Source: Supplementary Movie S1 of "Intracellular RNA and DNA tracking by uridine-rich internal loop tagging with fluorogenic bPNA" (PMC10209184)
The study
The authors develop a small, cell-permeable dye probe (TO-bPNA) designed to fluoresce when it binds a short uridine-rich internal loop (U4xU4) built into an RNA, and test it in fixed and live human cells alongside the established MS2 hairpin/coat protein label.

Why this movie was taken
It belongs to the live-cell CRISPR imaging test. U2OS cells stably expressing dCas9 and MCP-HaloTag were transfected with one plasmid encoding two guide RNAs, aimed at two repeat regions about 4.6 kb apart on chromosome 19. The IDR3 guide carries a single U-rich loop and is stained with TO-bPNA (green); the IDR2 guide carries eight MS2 hairpins, bound by MCP-HaloTag stained with JF549 (red). Cells were imaged 48 h after transfection, at 37 °C. Single merged two-colour panel, with images sized to show individual nuclei; 96 frames at 136 ms per frame, about 13 s. No scale bar or clock is visible in the frames.

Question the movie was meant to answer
What green and red signals appear in the live cell, where are they relative to each other, and how do their position and brightness behave over time?

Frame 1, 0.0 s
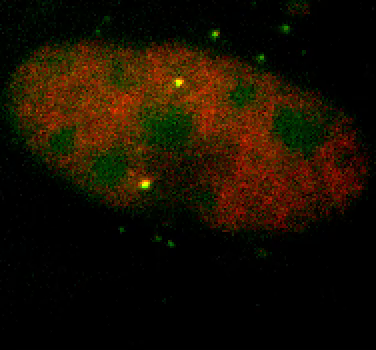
The nucleus of a living U2OS cell is carrying dCas9, apparently parked on chromosome 19, with two guide RNAs that make its position visible. dCas9 binds DNA without cutting it, and each repeat array gathers many guide complexes, so a locus stands out from unbound label; IDR3 offers 45 target repeats in about 2 kb (PMC11394217). TO-bPNA should light up on the IDR3 guide's U-rich loop, and MCP-HaloTag reports the IDR2 guide's MS2 hairpins. Two compact foci lie in the nucleoplasm, each with both labels overlapping. That fits arrays 4.6 kb apart, too close for light microscopy to separate reliably, on two chromosome 19 copies; this aneuploid line may hold others out of focus. Overlap alone is not proof: elsewhere, two tagged guides expressed from one plasmid formed mostly overlapping nuclear foci even without dCas9 (PMC5863892).

MCP-HaloTag also fills the nucleoplasm, probably mostly free or on unbound guides, but is depleted from several rounded areas, likely nucleoli, which MCP-sfGFP also avoids (PMC11394217). TO-bPNA is diffuse across the whole nucleus, nucleoli included, perhaps bound to ribosomal RNA or to guide-dCas9 complexes there. Puncta outside the nucleus, mostly TO-bPNA, are probably endosomal dye or transfection complexes.

The next 13 s test whether both labels stay together as the chromatin jiggles, and whether their brightness lasts. One frame cannot yet show either.

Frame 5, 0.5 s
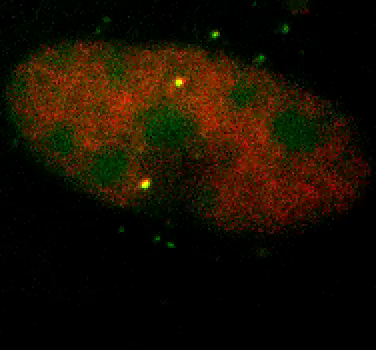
Both chromosome 19 loci hold their place over this half second, and each keeps its TO-bPNA and MCP-HaloTag signals together with no visible loss of brightness. That is expected for tethered chromatin: another CRISPR-labelled locus in U2OS cells showed confined motion with a diffusion constant of about 0.004 µm² per second (PMC5424063), only about a tenth of a micrometre in this time, near the limit of what the movie shows. Stable dCas9 binding would keep the guides in place; in that study most bleached telomere spots did not recover within 3 hours.

The nucleoplasmic MCP-HaloTag flickers from frame to frame, largely from photon noise, but richer and poorer patches recur, so part of its texture is real nuclear structure. A faint spot carrying both labels lies between the lower locus and the central nucleolus, far weaker than either locus. The probable nucleoli keep their shapes and TO-bPNA signal. Beside the lower locus, a broad patch stays poor in both labels, unlike the nucleoli; it may be a fold or dip of the nucleus leaving the focal plane. Most extranuclear puncta barely move, so they look confined or stuck rather than freely diffusing.

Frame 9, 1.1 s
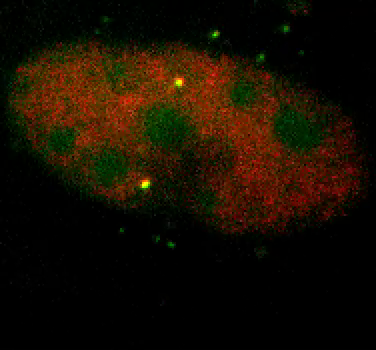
Both chromosome 19 loci stay bound by the two guide populations, with no sustained displacement or loss of either label. At each locus the TO-bPNA core keeps a thin fringe of MCP-HaloTag signal on much the same side from frame to frame. A cytoplasmic punctum just outside the upper nuclear edge, which carries both labels but no chromosome, shows the same offset as the upper locus. The fringe is therefore probably mostly colour misregistration, with the broader MCP-HaloTag focus adding to it, and does not measure the 4.6 kb between the arrays.

The nucleoplasmic MCP-HaloTag keeps a richer patch beside the central nucleolus through the flicker. Free protein should even out over that distance within a fraction of a second, so something probably retains it or limits the space it can enter. It might be an out-of-focus third locus, but it lacks a clear matching TO-bPNA focus here, so local crowding or guide-bound protein is as plausible.

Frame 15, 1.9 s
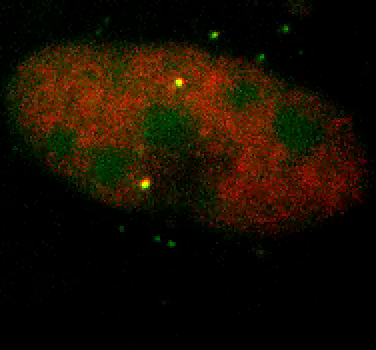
Chromosome 19 keeps both guide populations at its two visible loci for another 0.8 s, with no clear displacement or lasting dimming of either label. This fits stable dCas9 occupancy on tethered chromatin, but is still too short to measure guide residence or slow bleaching.

The faint patch beside the central nucleolus, on the side facing the nucleus's broader lobe, also stays in place through the flicker. Some TO-bPNA signal seems mixed with its MCP-HaloTag, so an out-of-focus third locus is slightly more plausible than I suggested, though the surrounding nucleoplasm contains both labels too.

One extranuclear punctum near the nuclear edge keeps both labels as well. It may be a vesicle that trapped both dyes, or a transfection complex. Overlap alone therefore does not identify a genomic locus; position within the nucleus and intensity above the nucleoplasm matter too.

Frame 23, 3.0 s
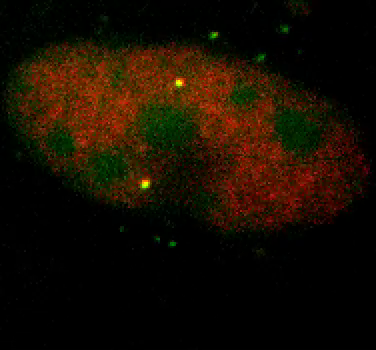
Both chromosome 19 loci stay occupied and in place for another 1.1 s, each keeping a bright TO-bPNA and MCP-HaloTag focus. The probable nucleoli also hold their positions, so the nucleus has not visibly drifted or turned. The lack of visible locus movement therefore fits tethered chromatin, rather than whole-nucleus motion happening to cancel it.

The patch at the rim of the central nucleolus keeps a faint spot with both labels, each about 1.3 to 1.4 times its surroundings. It never approaches either locus in brightness, so a third locus out of focus, an off-target cluster or a small body above or below the nucleus all remain possible.

Outside the nucleus, a faint TO-bPNA punctum beside the far-left end slides along the nuclear border rather than holding its place, as it has since the start. This looks like a vesicle or complex travelling past the nucleus.

The two labels are not evenly matched across the nucleus. TO-bPNA is relatively stronger in the half holding both loci and forms a faint halo outside that nuclear edge, while MCP-HaloTag dominates the opposite lobe. Uneven RNA or guide distribution, or mismatched illumination or focus between channels, could cause this, so the background ratio cannot be read directly as guide abundance.

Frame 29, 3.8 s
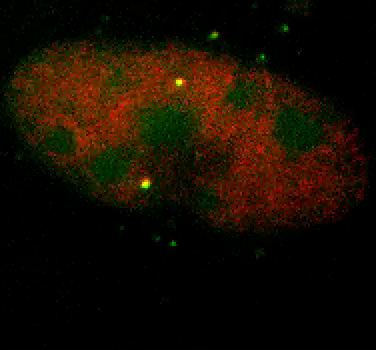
Chromosome 19 keeps both guide populations at its two visible loci, about where they were 0.8 s earlier and still well above the nucleoplasm. Since the start both labels have dimmed by a few percent at the foci, and MCP-HaloTag by about 5% and TO-bPNA by about 9% across the nucleus as a whole. A decline shared by the whole nucleus is what photobleaching would give, and does not need guides to leave the loci. The foci's small changes in outline are no larger than frame-to-frame flicker, and do not show the two arrays separating.

The large probable nucleoli still exclude MCP-HaloTag. The smaller one near the upper nuclear edge has a less regular border, but it fluctuates between frames, so noise or a slight focus change is likelier than remodelling.

One refinement: the broad patch I described as poor in both labels has a small TO-bPNA-retaining area at its margin, near the nuclear edge. This may be another nucleolus partly in focus, while the rest of the patch remains more consistent with a nuclear fold or dip.

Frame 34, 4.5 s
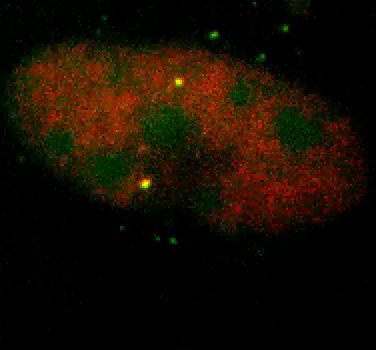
Chromosome 19 keeps both guide populations at its two visible loci for another 0.7 s. Neither focus shifts visibly, so dCas9 occupancy still looks stable on this timescale, and the probable nucleoli stay put around them.

Outside the nucleus, the brightest TO-bPNA punctum below it moves toward the nuclear border by about half its own width, while both loci stay in place. This is probably a vesicle or complex moving within the cytoplasm, and it weakens my earlier view that these puncta are stuck. Directed transport cannot be inferred from one small step.

Inside the nucleus, the faint spot between the lower locus and the central nucleolus holds its place. It carries MCP-HaloTag at about twice, and TO-bPNA at about one and a half times, the level around it. Both labels in one fixed spot point to a real local cluster: a chromosome 19 copy out of focus, an off-target or plasmid-derived guide cluster, or a small body just above or below the focal plane. It stays far weaker than either locus, so I would not call it a third copy.

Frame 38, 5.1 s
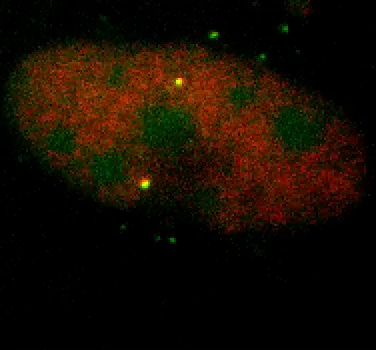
Chromosome 19 stays labelled at both visible loci for another 0.5 s. Each focus keeps its TO-bPNA and MCP-HaloTag signals together, with no visible shift, so both guide populations still look stably held on tethered chromatin.

The faint spot between the lower locus and the central nucleolus flickers in single frames but persists when they are taken together, with both labels and in the same place. That favours a bound cluster or another slow body over a chance fluctuation. The cytoplasmic punctum below the nucleus keeps its new position without sustained travel.

The nucleus also has a small area in the lobe to the left of the upper locus, near the upper edge, where MCP-HaloTag is reduced but TO-bPNA remains. It recurs in the same place despite a fluctuating border, so it is probably a small nucleolus, or the edge of one lying out of focus.

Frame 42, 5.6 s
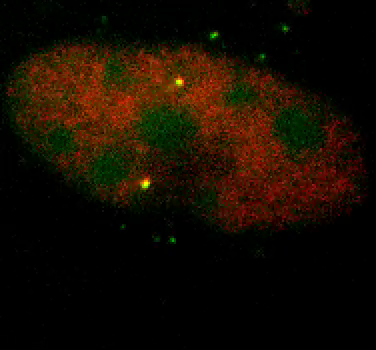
Chromosome 19 keeps both guide populations at its two visible loci for another half second. Neither focus shifts visibly, and neither label drops abruptly; since the start the foci and the nucleus as a whole have dimmed by a similar tenth or so, as photobleaching would give. The record still fits stable dCas9 occupancy on tethered chromatin. Balanced exchange of single complexes or dyes would remain hidden under two steady foci.

The small MCP-HaloTag-poor area in the lobe left of the upper locus keeps its TO-bPNA signal and its place while its border flickers, and so does the one at the margin of the broad dim patch. This modestly strengthens the reading of both as nucleoli partly in focus, since chance noise would not recur in the same spots. It does not tell whether the probe there is on guide RNA or on ribosomal RNA; a cell without the tagged guide would be needed for that.

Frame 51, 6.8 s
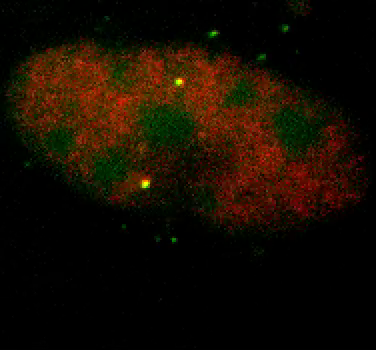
Chromosome 19 keeps both guide populations at its two visible loci for another 1.2 s, with TO-bPNA and MCP-HaloTag together and no visible shift. The single-loop guide still marks the same sites as the eight-hairpin guide, as expected if stable dCas9 complexes hold both on tethered chromatin.

In the cytoplasm, the faint TO-bPNA punctum beside the far-left end of the nucleus becomes clearer and keeps sliding along the nuclear border. It has covered about 8% of the nucleus's length since the start, always in the same direction. Confined jostling would reverse, so a vesicle or complex carried along the nuclear surface, probably by a motor or cytoplasmic flow, is likelier. The punctum above the upper nuclear edge has lost about a third of its MCP-HaloTag signal since the start, but almost none of its TO-bPNA.

The faint dual-labelled spot at the rim of the central nucleolus begins to shift toward the broad dim patch, unlike either locus. The small nucleolus near the upper nuclear edge only fluctuates in outline, so slight focus change or sparse photons are likelier than remodelling.

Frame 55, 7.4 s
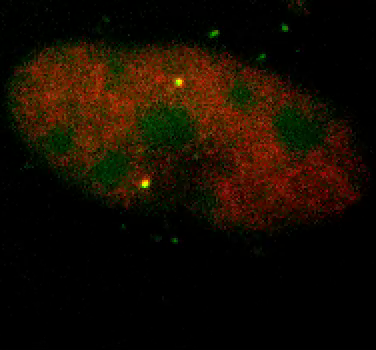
Chromosome 19 keeps both guide populations at its two visible loci for another 0.5 s. The foci show no visible shift, so the single-loop and eight-hairpin guides still report the same stably occupied chromatin just past the midpoint of the movie. Both labels have by now dimmed by roughly a tenth or more at the foci and across the nucleus alike, which fits photobleaching rather than guides leaving these two sites.

In the broader lobe, MCP-HaloTag stays somewhat richer in the nucleoplasm between the large nucleolus and the broad dim patch, although its grain changes every frame. Mobile protein can hold such a steady pattern if the space open to it differs from place to place, or if the nucleus is thicker there; a third locus is unlikely, since no compact TO-bPNA focus forms. The large nucleolus still excludes MCP-HaloTag, and its ragged border only fluctuates.

The faint cytoplasmic punctum by the far-left end flickers in single frames but is still there, and has advanced a little farther along the nuclear border. This supports sustained travel rather than a brief appearance in focus.

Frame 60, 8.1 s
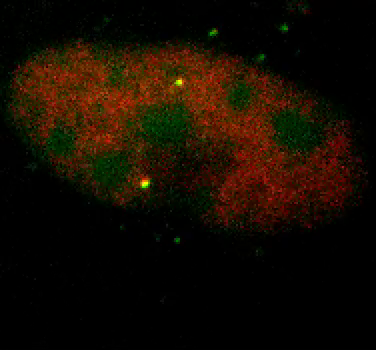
Chromosome 19 keeps both guide populations at its two visible loci for another 0.7 s. Neither focus moves visibly. The upper one looks slightly flatter in the last frame, but that is within its usual flicker, so there is still no sign of guide loss or of the two arrays separating.

The cytoplasmic TO-bPNA punctum below the nucleus shifts sideways by about half its width, toward the broader lobe. Its earlier step was toward the nuclear border, so this one body has changed direction. The punctum at the far-left end instead keeps its steady course along the nuclear border, so cytoplasmic bodies in this cell move in different ways. The loci share neither motion, so the whole cell has not drifted.

The faint dual-labelled spot from the rim of the central nucleolus keeps creeping toward the broad dim patch, its two labels moving together. Chromatin held as the loci are would not be expected to do this, so it is probably a mobile body over or under the nucleus, or a drifting guide cluster.

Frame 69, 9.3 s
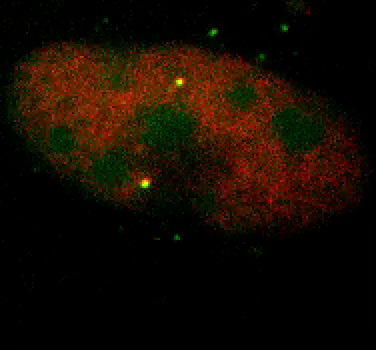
Chromosome 19 keeps both guide populations at its two visible loci for another 1.2 s, with TO-bPNA and MCP-HaloTag together, so occupancy still looks stable.

The faint spot between the lower locus and the central nucleolus is still in place, with both labels well above their surroundings. Persistence in one position suggests something bound or slow-moving: a small guide-dCas9 cluster, an off-target or plasmid-derived focus, or a chromosome 19 copy out of focus. It remains far dimmer than either locus, so its identity is open. The other dual-labelled spot, which left the nucleolar rim, keeps moving toward the dim patch, so these two faint spots are not the same kind of object or are not equally tethered.

The cytoplasmic punctum below the nucleus takes a second step toward the nuclear border, again by about half its width. With two steps the same way and no return along that line, slow net transport is now as plausible as confined jostling. The far-left punctum continues along the nuclear border.

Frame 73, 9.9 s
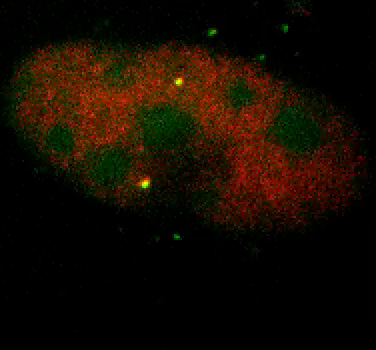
Chromosome 19 keeps both guide populations at its two visible loci for another 0.5 s. Each focus shows no visible shift, with TO-bPNA and MCP-HaloTag together, so stable dCas9 occupancy on tethered chromatin remains the simplest reading.

The broader lobe holds a diffuse MCP-HaloTag-rich area between the broad dim patch and the far lower edge of the nucleus. Its grain changes, but one compact spot within it keeps its place, as it has since the start, at about 1.6 times the MCP-HaloTag level around it. No TO-bPNA focus matches it. It may be a cluster of the MS2-tagged guide or of MCP-HaloTag itself; a labelled chromosome 19 copy should carry both labels, although TO-bPNA is weaker throughout this lobe.

The weak spot between the lower locus and the central nucleolus flickers but keeps both labels above their surroundings over the interval. Its identity stays open.

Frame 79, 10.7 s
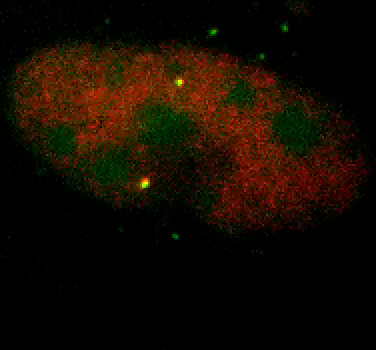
Chromosome 19 keeps both guide populations at its two visible loci for another 0.8 s, without a visible shift. The MCP-HaloTag fringe on the upper locus varies in strength while its TO-bPNA core holds. This is no more than flicker, so it does not show guide exchange or the two arrays moving apart.

Just beyond the upper locus, toward the nuclear edge, the last frame shows a small spot poor in MCP-HaloTag that keeps some TO-bPNA. It resembles the small probable nucleoli, but it is not consistently there in the preceding frames. It could be a chance dip in photons or a structure grazing the focal plane; only recurrence would favour a nucleolus.

The cytoplasmic punctum below the nucleus moves back from the broader lobe, opposite to its earlier sideways shift, but it does not give up its approach to the nuclear border. Its sideways motion therefore looks like jostling, while its approach to the nucleus looks like net movement. The far-left punctum is still travelling along the border.

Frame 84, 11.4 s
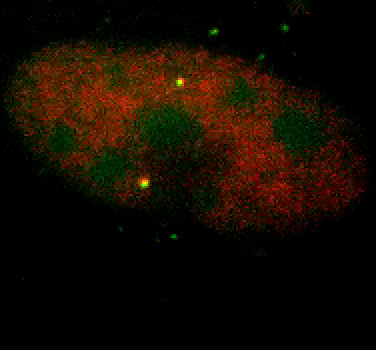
Chromosome 19 keeps both guide populations at its two visible loci for another 0.7 s. TO-bPNA and MCP-HaloTag remain together at each, so stable dCas9 occupancy on tethered chromatin is still the simplest reading. The lower locus keeps its MCP-HaloTag fringe on the upper side of the TO-bPNA core, a steady offset rather than two arrays moving apart.

The MCP-HaloTag-poor spot just beyond the upper locus becomes less distinct by the end, so it cannot be called a nucleolus. The established nucleoli hold their places.

In the cytoplasm, the punctum below the nucleus moves a little farther back from the broader lobe. The fainter TO-bPNA punctum beside it is not a new arrival: it has been there since the start and has lost more than half its signal. The nucleus as a whole has lost only about a fifth of its TO-bPNA signal, so bleaching at the nuclear rate does not explain the fade; faster local bleaching, movement out of focus or loss of dye could.

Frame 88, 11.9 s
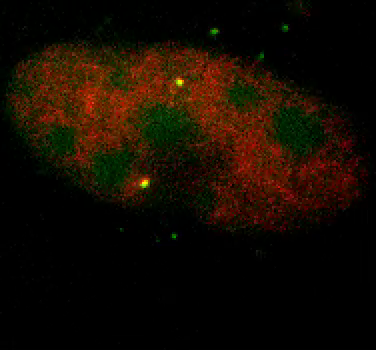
Chromosome 19 keeps both guide populations at its two visible loci for another half second. Each focus shows no visible shift, so dCas9 occupancy on tethered chromatin still looks stable.

The lower locus looks slightly tilted in the last frame, but over the interval its MCP-HaloTag fringe keeps the same offset from the TO-bPNA core, so the arrays are not rotating or separating. Nucleoplasm between that locus and the neighbouring nucleolus also looks richer in MCP-HaloTag in the last two frames, probably a fluctuation in the mobile pool.

The large nucleolus keeps excluding MCP-HaloTag, and only its border flickers. The cytoplasmic punctum below the nucleus pauses, with its faded neighbour still beside it. The punctum that began beside the far-left end remains at the nuclear border, now harder to separate from the halo of TO-bPNA there.

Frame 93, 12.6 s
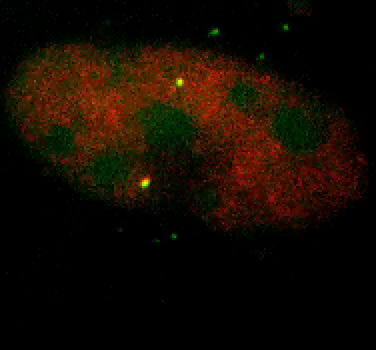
Chromosome 19 keeps both guide populations at its two visible loci for another 0.7 s. The lower locus's MCP-HaloTag fringe stays mostly on the upper side of the TO-bPNA core. The MCP-HaloTag-rich nucleoplasm between that locus and the neighbouring nucleolus changes unevenly, as a fluctuating mobile pool would. The nucleoli stay near their places, and the cytoplasmic punctum below the nucleus barely moves.

Across nearly the whole movie, each locus has crept about a quarter of a focus's width, the upper one sideways toward the broader lobe and the lower one toward the nuclear interior. Both labels made the same small move at each site, which is what two guide populations on one stretch of chromatin should do, and the different directions exclude simple drift of the nucleus.

The single-loop guide has therefore marked the same two sites as the eight-hairpin guide, consistent with stable dCas9 occupancy on tethered chromatin. Twelve seconds cannot give guide residence times or rule out balanced exchange, and overlap alone cannot prove the TO-bPNA is on its U-rich loop or the foci on chromosome 19; a guide lacking the loop and a non-targeting guide would test these.

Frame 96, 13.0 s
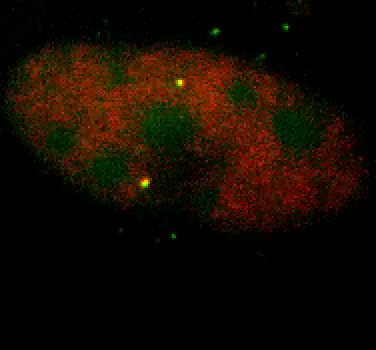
Chromosome 19 ends the movie with both guide populations still held at its two visible loci, TO-bPNA and MCP-HaloTag together at each. The 13 s record is not free of fading: MCP-HaloTag has dropped by about 15% and TO-bPNA by about 23% across the nucleus, and the foci by similar or slightly larger amounts in MCP-HaloTag. A decline shared with the whole nucleus is mainly what photobleaching would give, so it is not evidence that guides left these sites, and stably bound dCas9 on tethered chromatin remains the simplest reading.

In the broader lobe, the compact MCP-HaloTag-rich spot below the large nucleolus flickers in single frames but is still in the place it has held all along. It has no matching TO-bPNA focus, so it is more likely a cluster of MS2-tagged guide or MCP-HaloTag than a chromosome 19 locus carrying both guides. The nucleolus beside the lower locus looks better defined after the first frame, while its place is unchanged, so fluctuation in the surrounding MCP-HaloTag signal is likelier than remodelling.

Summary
DCas9 binds two repeat arrays about 4.6 kb apart on chromosome 19 without cutting them. TO-bPNA is designed to fluoresce on the IDR3 guide's single U-rich loop, while MCP-HaloTag binds the IDR2 guide's MS2 hairpins. Repeats concentrate the guides, so a locus stands out from the surrounding pool.

From 0.0 to 13.0 s two nuclear foci carry both labels, probably two chromosome 19 copies. Each creeps only about a quarter of a focus's width, in different directions, and its two labels move together, as expected for guides on one piece of tethered chromatin. The constant fringe of MCP-HaloTag is probably mostly colour misregistration, since a cytoplasmic punctum shows the same offset as the upper locus. Both labels fade gradually across the nucleus, MCP-HaloTag by about 15% and TO-bPNA by about 23%, and the foci fade broadly alongside, which fits photobleaching. MCP-HaloTag fills the nucleoplasm in a partly stable pattern and is excluded from the probable nucleoli, whereas TO-bPNA is diffuse throughout. Cytoplasmic puncta, mostly TO-bPNA, move and fade independently of the loci.

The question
The movie answers this partly. Both labels overlap in two bright nuclear foci throughout. Position is answered clearly: the foci are nearly still, their labels move together, and the arrays are not resolved. Brightness falls slowly with the nucleus as a whole; the focus cores are saturated in display, so their loss is only approximate, and MCP-HaloTag there may fall slightly faster than in the nucleus. The movie cannot prove that TO-bPNA is on its loop, or that the foci are chromosome 19: two tagged guides made from one plasmid can form overlapping nonspecific foci without dCas9 (PMC5863892). A loopless guide, a non-targeting guide, cells without dCas9 and DNA FISH would address these. Guide exchange needs photobleaching recovery; elsewhere most bleached dCas9 spots at telomeres did not recover within 3 hours (PMC5424063).

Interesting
A faint TO-bPNA punctum slides along the nuclear border from the far-left end throughout the movie, covering about an eighth of the nucleus's length in one direction with only a brief pause near 4 to 5 s. I am confident of the motion; motor-driven vesicle transport is likely but untested. The punctum below the nucleus also makes a net approach of about one and a half times its width, in two main steps. Lysosome markers and nocodazole would test both.

Several much weaker nuclear spots are real. One between the lower locus and the central nucleolus carries both labels and never moves: perhaps a copy out of focus, an off-target site or a plasmid-derived cluster. Another stays at the rim of that nucleolus until about 6 s, then moves more than ten times as far as either locus, both labels together, so it is probably not a tethered locus. A third, in the broader lobe, has MCP-HaloTag only. Z-stacks and single-guide controls would separate these.

The punctum above the upper nuclear edge loses about half its MCP-HaloTag by 7.4 s but little of its TO-bPNA by then, while the nucleus loses about a tenth of its MCP-HaloTag. Local bleaching or changing cargo could explain it; confidence in the cause is low.

TO-bPNA is 1.1 to 1.4 times brighter in nucleoli than just around them. It may bind ribosomal RNA, as suggested for another thiazole orange conjugate (PMC11973503), or IDR3 guide-dCas9 may gather there. Cells without the looped guide would tell.

